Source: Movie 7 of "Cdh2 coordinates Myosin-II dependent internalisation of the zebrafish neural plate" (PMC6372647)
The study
The authors use live confocal imaging, cdh2 loss of function and a myosin inhibitor to ask how cells of the zebrafish hindbrain neural plate, which is not a conventional columnar epithelium, move inside the embryo during neurulation, and what non-muscle Myosin-II and the adhesion protein Cdh2 (N-cadherin) do in this.

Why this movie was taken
To follow Myosin-II in a living embryo with reduced Cdh2. The embryo carries Tg(actb1:myl12.1-GFP), a myosin light chain fused to GFP (green, labelled myosin:GFP), and was injected with a cdh2 antisense morpholino (label cdh2 MO). Single panel, transverse confocal view at prospective hindbrain level, dorsal surface at top. The cyan arrowhead marks the midline, ov the otic vesicle; pale yellow arrows are authors' marks along the dorsal surface. A superficial non-neural layer (EVL) covers the neural plate. Frames are 5 min apart, 17 frames; no clock or scale bar is visible, and the exact starting stage is not stated.

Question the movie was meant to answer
Where is Myosin-II:GFP in the neural plate when Cdh2 is reduced, and does its distribution or the tissue's shape change over time?

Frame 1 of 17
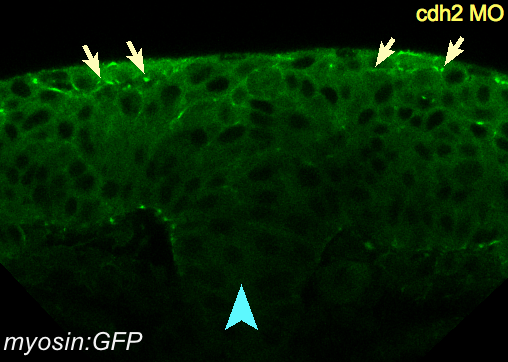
The zebrafish hindbrain neural plate is a multilayered, incompletely epithelial sheet, roofed by the EVL. Its two halves normally converge on the midline, where cells move inward and build a solid neural keel that becomes a rod before a lumen opens. Non-muscle Myosin-II pulls on cortical actin, and cadherins such as Cdh2 are known from other tissues to couple that tension between neighbours. Reducing Cdh2 therefore tests whether cells can still assemble a contractile network at their surface and turn it into inward movement.

Here the plate is broad and thick, its dorsal surface a smooth arch with no midline groove, while a deeper stem of cells extends ventrally at the midline, between two dark gaps. The study's unperturbed embryo starts with a similar stem, so that shape alone is no defect. The myosin pattern does differ. In that embryo the marked superficial myosin is a medial band about one stem-width across; here it forms short, broken streaks and foci on both sides, spread over about two and a half stem-widths and sparse at the midline surface. The rest is diffuse in the cytoplasm, outlining nuclei as dark ovals. Some streaks probably belong to the EVL or its boundary with the plate. Foci also mark the basal border. A few large, round cells without a clear nucleus are probably dividing, and isolated deep bright spots could be cytokinetic remnants. The dimmer deep signal may partly reflect light loss with depth.

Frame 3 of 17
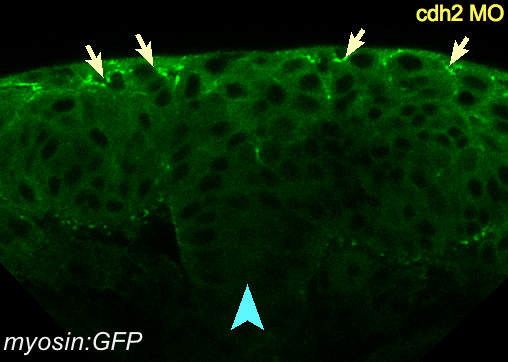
Myosin-II is remodelling in patches rather than joining into a shared contractile network. Over these 10 minutes the dorsal foci shift and re-form, still clustered on both sides of the midline and still sparse at the midline surface. Several now continue as short streaks running from the surface down between subsurface cells, clearest on either side of the midline, so myosin is probably gathering at cell-cell borders, with cell contraction there possible but not shown. A single streak deep near the midline has no visible precursor; it could be a local cortical contraction or a cytokinetic remnant.

Such turnover is not by itself a sign of low Cdh2: superficial cells of the normal plate pulse every 2-3 minutes, and cdh2 mutant cells still do (PMC12509490). Frames five minutes apart miss whole pulses, and most cells cannot be followed from one frame to the next, so the unequal shifts of the marked foci do not report convergence. The plate remains broad, with a smooth, ungrooved dorsal surface, so local myosin enrichment has not yet produced visible infolding. The large pale cell near the midline surface is gone, consistent with division or movement out of the plane. Basal myosin remains punctate.

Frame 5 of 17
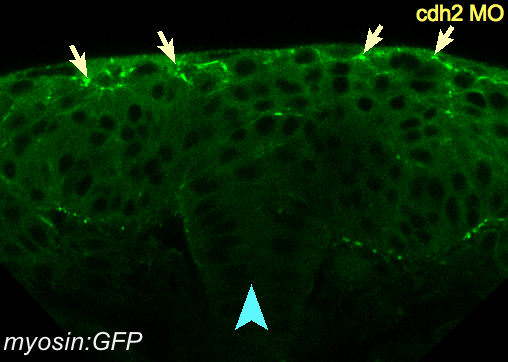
Myosin-II keeps assembling locally around individual cells, without linking into a network that draws both halves of the plate inward. Some of this activity probably belongs to cell division. Two large, rounded cells lacking a clear nucleus appear on one side of the midline, and five minutes later bright myosin arcs partly encircle cells at about the same places. That would fit cortical contraction during or after mitosis, though no daughter pairs can be followed.

The midline streak noted earlier is lost within five minutes, and a differently oriented one lies above two adjacent nuclei in this frame. Such short lifetimes fit transient cortical or cytokinetic myosin better than a stable cable, although cells passing through the optical plane would look the same. On the opposite side, foci now extend down from the surface between cells.

Myosin therefore stays concentrated in two separate lateral groups, with little at the midline surface, where inward movement would normally begin. The dorsal surface stays smooth and broad, and myosin forms rows of puncta along the basal border on both sides of the stem.

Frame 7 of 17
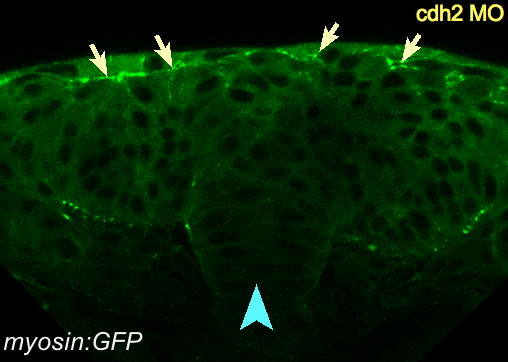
Myosin-II has begun linking up on one side of the midline. Scattered foci there give way to a short dense streak beneath an EVL cell, and five minutes later to a nearly continuous line along the EVL-plate interface. Fine myosin-marked borders fan down from it between subsurface cells, so plate cells may be gathering actomyosin at their superficial ends, though the EVL's underside could contribute. The earlier picture of purely isolated assembly therefore needs qualifying: with Cdh2 reduced, local alignment is still possible, but it is strongest well lateral to the midline, away from where cells normally sink in.

Across the midline, myosin remains in separate clumps, some now nearer the midline. A bright arc there gives way to a small ring of puncta, perhaps a rounding or blebbing cell cortex.

The tissue itself changes at its edge. On the side with the clumps, the basal border of the plate's lateral part lifts, thinning it there by about a seventh, while the plate closer to the midline keeps its thickness. This could be the margin rounding up or deeper tissue pushing from below. The surface remains ungrooved and the deep midline stem no narrower: no inward movement is visible yet.

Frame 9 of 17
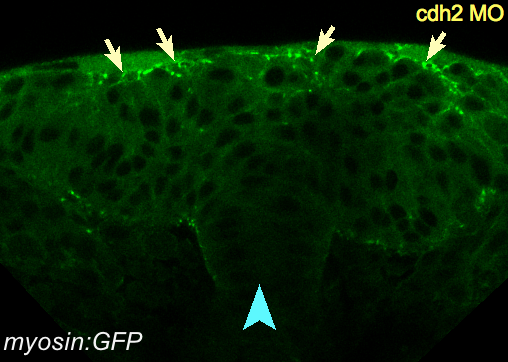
Superficial myosin stays concentrated but changes its arrangement. On the side that had aligned, a beaded line reaches the midline within five minutes, then breaks into separate clumps, while the lateral accumulation loses only a little intensity. The break in continuity is therefore not a collapse of the network, and it does not show weak adhesive anchoring: in the study's unperturbed embryo the medial myosin line also breaks into clumps and rejoins, and there the tissue still moves inward.

Across the midline, myosin builds along an oblique boundary. The ring of puncta gives way to arcs beside a large, rounded cell and a thin line beneath it, then to a beaded chain running from the outer marked site down and away from the midline. It may mark the neural plate's border with neighbouring ectoderm. More foci also appear at and just beside the midline, at and below the surface, so that region is no longer so sparse.

On this side the basal border of the lateral plate lifts further, thinning it by about another eighth, so the plate is acquiring a rounded lateral wing without a midline groove. Basal myosin also becomes more clustered.

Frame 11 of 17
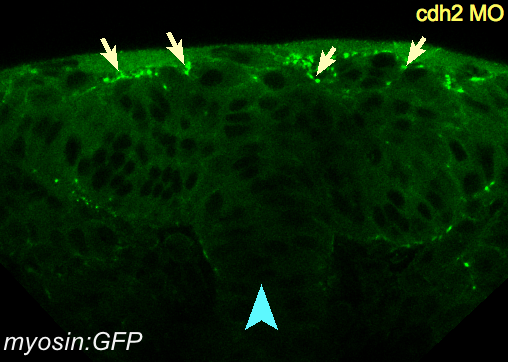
Superficial myosin keeps reorganising around individual cells, and for the first time one patch seems to sink inward. On the side with the oblique chain, the inner marked focus ends up progressively deeper below the EVL over both five-minute steps, at nearly the same distance from the midline. Puncta now surround it, dipping below the surface and rising again, so the plate's superficial boundary may be folding in locally, although turnover or the addition of deeper foci could look the same. Myosin in this patch rises strongly. It lies to one side of the midline, whereas the unperturbed embryo dips at the midline itself.

The oblique chain gives way to a bright arc along a large, rounded, pale cell, then to a short clump once that cell is no longer visible. This favours a mitotic or contracting cell cortex over the stable tissue border suggested earlier.

Across the midline, the lateral accumulation stays strong, and its clumps line up again as a short beaded row between the two marked sites. Beneath it the basal border of the lateral plate now lifts too, thinning it by about a tenth, so both sides are forming rounded wings. The outer embryo surface remains smooth, and the plate stays broad.

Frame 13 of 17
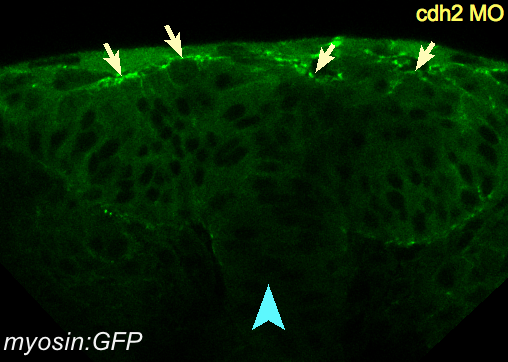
Myosin-II is again continuous along the plate's superficial boundary, most strongly on the side that formed a line earlier. The beads between the two marked sites fuse within five minutes into a nearly continuous line, which persists to this frame and extends past the inner site toward the midline. Fine myosin-marked borders run down from it between slender cells. Low Cdh2 thus leaves the ability to assemble and align superficial actomyosin, in keeping with cdh2 mutants, whose surface cells still contract in pulses but shrink less often (PMC12509490). The line lies mostly lateral to the midline, so tension there would not obviously draw midline cells inward.

Across the midline, the sunken patch becomes a myosin-lined cup, then a wider, shallow trough, but gets no clearly deeper. Local infolding therefore remains possible, without sustained inward movement. Large, round, probably mitotic cells appear nearby for one frame, which could disturb the boundary there, and myosin then forms branching strands around the outer site.

Myosin now approaches the midline surface from both sides but leaves a gap. The deep midline stem is no narrower, and the lateral wings keep their rounded outline.

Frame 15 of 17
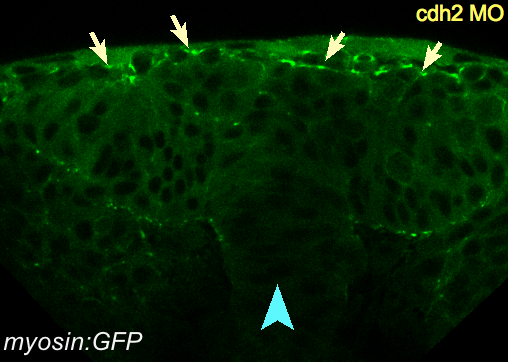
Superficial myosin now shifts toward the midline while the lateral line on one side dissolves. That line breaks into clumps within five minutes, beneath two large, pale cells; one, under the EVL, has a myosin-lined edge. The clumps then give way to a compact focus in a small notch between superficial cells, and the long-lived accumulation there fades. Cell borders below fan toward this focus, as if several plate cells taper their superficial ends onto one contractile node, though turnover or a changed plane could also contribute.

Across the midline, the trough flattens into a nearly straight, interrupted line. The infolding suggested earlier was therefore transient, or only a boundary pushed down by rounded cells. At 65 minutes a thin sloping line beneath an EVL nucleus crosses the midline, and by this frame the brighter line reaches it, so the midline surface carries about twice the myosin it did ten minutes earlier. The EVL's underside may supply part of this. A small superficial cell above the line carries a myosin ring, perhaps as it rounds or contracts.

Midline myosin has not made a groove: the surface is flat and the deep stem stays wide, while basal myosin forms longer beaded rows. Cells can evidently still concentrate myosin, but without visible coordinated inward movement.

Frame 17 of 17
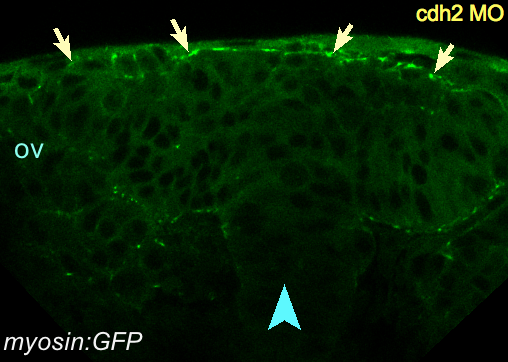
A thin, nearly continuous superficial line now spans the midline. Short streaks and a sloping line give way to it within five minutes, joining the two inner marked sites. It is longer than the segment that crossed the midline earlier but no stronger, and it runs directly beneath the EVL, whose underside could contribute. Bridging has not pulled the halves together: marked myosin still extends across more than two and a half stem-widths, and no groove has formed.

The compact focus disperses into a short vertical streak, then foci around individual cells, so that node was transient. It lay within the neural wing, since the labelled otic vesicle sits farther lateral and deeper, beyond the wing's basal border. That border now rises steeply on both sides, leaving two rounded wings on a wide deep stem. The cdh2 mutant in the same study reaches a similar T-shape.

The unperturbed myosin embryo, when its otic vesicles are labelled, has instead become a compact, solid keel: its medial myosin band has narrowed, dipped at the midline and gone, and its sides have drawn together. With Cdh2 reduced, myosin assembly thus persists without being confined to the midline or producing inward movement. The two embryos may not be exactly stage-matched, so the timing of the difference is less certain than its form.

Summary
Neural plate cells normally converge on the midline and move inward, probably using cortical actomyosin tension passed between neighbours by cadherins such as Cdh2. With Cdh2 reduced, this plate still assembles Myosin-II, but across a wide dorsal area rather than in one medial band. At 0 min myosin forms broken superficial streaks on both sides and is sparse at the midline. By 20 min arcs surround some cells. From about 30 to 60 min one lateral region stays rich in myosin, alternating between a continuous line (30-35 and 55-60 min) and clumps, and then fades. On the other side myosin gathers beside the midline from about 40 min and lines a shallow cup at 50-55 min, near probably dividing cells; the cup flattens by 70 min. Myosin crosses the midline surface from about 65 min, and by 80 min a thin line spans it.

The plate stays ungrooved over a wide deep stem. Its lateral parts do change: about 200 minutes' worth of convergence is not seen, but the basal border lifts on both sides, thinning the plate far from the midline by about a quarter while it keeps its thickness nearer in. The result is two rounded wings on a stem.

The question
Myosin:GFP is diffuse in the cytoplasm and enriched in foci and short lines at the superficial boundary, at some subsurface cell borders and along the basal border. Its distribution changes repeatedly, but the marked superficial myosin spans about two and a half stem-widths at both the start and the end. In the study's unperturbed myosin embryo the marked zone starts about one stem-width across, is strongest at the midline, shrinks to about a sixth of its width by 60 min, dips into a small midline groove at about 45-55 min and then disappears as a solid keel forms. Shape here changes by wing rounding, without a lasting groove or clear inward movement, and resembles the T-shape of the study's cdh2 mutant. This is one embryo of each kind, perhaps not exactly stage-matched. Cells cannot be followed between frames, the arrows mark bright foci rather than tracked cells, and EVL signal is possible.

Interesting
First, superficial myosin lines break into clumps and re-form within minutes. This is probably not the defect: the unperturbed line does the same, and cdh2 mutant surface cells pulse with the normal 2-3 minute period but shrink less often (PMC12509490). Low Cdh2 may instead leave contraction uncoupled from lasting shrinkage and convergence. I am fairly sure of the turnover, moderately of that reading. Imaging every few seconds with membrane and myosin labels, in mutants and controls, would test it.

Second, myosin is misplaced more than missing. It reaches the midline only late, when the unperturbed embryo's band has already narrowed and gone. Cdh2 may be needed to focus contraction medially, or medial myosin may simply accumulate because converging cells bring it there; this movie cannot separate them. Restoring Cdh2 in medial cells only, while tracking labelled nuclei, would help.

Third, basal puncta form beaded rows on both sides within about 20 min, along a border that then bows upward. They may reflect basal tension shaping the wings, or belong to underlying tissue. I am fairly sure of the enrichment, unsure of its role. Laminin and membrane labelling would locate it; laser cuts would test tension.

